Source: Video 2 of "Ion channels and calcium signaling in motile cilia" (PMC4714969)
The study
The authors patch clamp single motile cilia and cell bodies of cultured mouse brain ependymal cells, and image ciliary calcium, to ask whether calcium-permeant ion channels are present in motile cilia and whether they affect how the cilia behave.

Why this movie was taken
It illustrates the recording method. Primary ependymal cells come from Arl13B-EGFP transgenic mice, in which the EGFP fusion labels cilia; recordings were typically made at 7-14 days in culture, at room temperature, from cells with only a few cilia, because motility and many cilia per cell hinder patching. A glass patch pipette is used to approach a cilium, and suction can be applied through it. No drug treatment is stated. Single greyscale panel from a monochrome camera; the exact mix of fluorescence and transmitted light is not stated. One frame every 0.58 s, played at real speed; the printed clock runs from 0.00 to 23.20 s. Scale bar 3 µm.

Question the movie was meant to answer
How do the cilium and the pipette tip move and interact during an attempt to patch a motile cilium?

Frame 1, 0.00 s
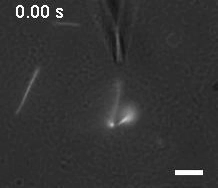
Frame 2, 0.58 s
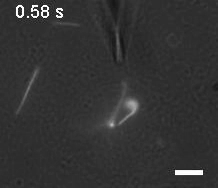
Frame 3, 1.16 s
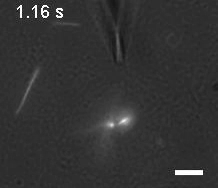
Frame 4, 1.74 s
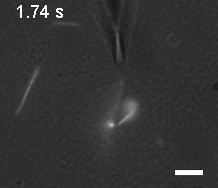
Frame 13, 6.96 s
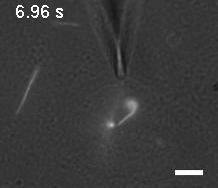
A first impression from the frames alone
The partner's strobed cycle is regular enough to constrain its hidden beat frequency. Seen in the kymograph: compact, bright poses fall at about frames 1, 3, 6, 9, 12, 15, 18, 20, 23, 26, 29, 32, 34, 37 and 40. The intervals are only 2 or 3 frames. One constant period of about 2.8 frames (1.6 s) fits them all to about half a frame, through both capture and pipette displacement. Inference: accumulated phase error is at most about 0.2 cycle over 23 s. True frequency could be about 0.62 Hz or any alias at whole multiples of 1.72 Hz plus or minus 0.62 Hz. Ciliary beating is known to have phase noise, so such coherence would be surprising over hundreds of fast beats. The sharp hooked poses also need a short exposure or slow motion. Either this cilium beats much more slowly than the 22 Hz slice value cited in the summary, or it is unusually regular.

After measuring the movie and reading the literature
Untouched cilium keeps time but its phase wanders
In one movie, the cilium beside the one being patched repeats its poses with an apparent 1.6 s period, but its timing wanders measurably, and because the camera sampled too slowly its true beat rate cannot be read off.

The deciding test, high-speed film with a known exposure, cannot be run on this file. What follows concerns one cilium in one movie, and its true beat rate stays open.

Two moving cilia stand side by side. One is caught by the pipette at about frame 25. The other, its partner, alternates between a hooked pose and a compact, nearly end-on pose. The first reader saw a constant rhythm and argued that the partner is either slow or unusually regular.

The rhythm is real: one spectral peak at 0.355 cycles per frame, apparent period 1.63 s, well above shuffled controls, with no recycled frames. But it is not a strict clock. All 13 analysis variants favour a phase that diffuses, at about 0.002 cycle squared per frame, over both a strict period and near-random phase. The phase strays by up to about 0.18 cycle each way. Simulations show that the estimate is reliable near this value but too low for very noisy rhythms.

Sampling allows true rates of 0.61, 1.11, 2.34, 2.84, 4.06 Hz and so on. Compared with Volvox and Chlamydomonas, the partner would be ordinary up to about 4 Hz, as good as the best of them at 4-6 Hz, and better above 8 Hz. An 11 Hz beat with the lower Chlamydomonas noise reproduced the result in 0 of 50 simulations. The source paper says that sparsely ciliated cells often beat two to three times slower than their neighbours, which also suggests a few hertz.

Evidence against a slow beat must be set beside this. In the paper's control cultures none of 40 analysed cilia beat below 5.75 Hz. Few partner frames are intermediate, suggesting a brief exposure relative to the beat, but the target cilium's intensities are nearly continuous. The noise comparison also crosses species. I therefore give about 65% to a slow, ordinary beat and 28% to a fast, unusually regular one.

The 22 Hz benchmark was not found in the source text, where 22 is a calcium velocity; another study gives 22.4 Hz for acute ependyma.

Two side observations stay weak. The target's own apparent rate, 0.40 Hz over 24 frames, only just exceeds its null maximum. The partner's apparent quickening after capture disappears when phase diffusion is allowed for (p=0.29-0.60).

Neither other movie repeats the result: Video 1 has an ambiguous peak and ends in a loop, and beating was inhibited in Video 3.

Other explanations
1. Fast beat (8 Hz or more) with unusually low phase noise: about 28%. For: most of the 40 control cilia beat this fast. Against: needs D/f of about 0.0004 or less, two- to threefold better than the best algal value used; short exposure needed.
2. Fast beat with much larger noise that mimics the pattern: about 3%. 2 of 50 simulations at D=0.032 gave so low an estimate.
3. Frames selected or triggered: about 3%. Against: no duplicates in 41 frames, no recurring noise, pipette moves on, second cilium has another apparent rate. For: Video 1 of the same paper contains a loop.
4. Chance from random phases: about 1%. Against: checks.
5. Partner locked to the target: not supported; apparent rates differ, but the target peak rests on 24 frames.
6. Capture changes the partner's rate: not shown, p=0.29-0.60 with diffusion.

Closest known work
Nearest: PMC4113993 (opened): Volvox flagellar phase noise relative to frequency, 0.005 fitted and 0.002 direct, at 33 Hz from high-speed film. Same quantity; differs in organism and in knowing the true rate. Left as new here: a phase-diffusion estimate for one cultured mouse ependymal cilium, without its true rate.
PMC11098555 (opened): Chlamydomonas noise parameters. 
PMC7616081 (opened): noisy, long-correlated Chlamydomonas beat intervals. 
PMC9178357 (opened): ependymal beat 22.4 Hz at room temperature and errors from low frame rates; acute tissue. 
PMC5651853 (opened): ependymal rate classes. 
PMC3973360 (opened, a check, no match for the words searched): not used. 
PMC4714969 (opened): source.

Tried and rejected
Frequency change on capture: p=0.003 with white residuals, p=0.29-0.60 once phase diffusion is included. My first width for D rested on one model; rerun over 13 variants, two segments and 50 simulations per value. Those simulations and a check show that large D is underestimated, so the upper limit is softer than first stated. Duplicate frames: none. Gradient sharpness as exposure estimate: uninformative. Video 1 as a repeat: ambiguous peak and looped ending. Locking of the two cilia: ratio near 1.52 not pursued, aliases make it ambiguous.

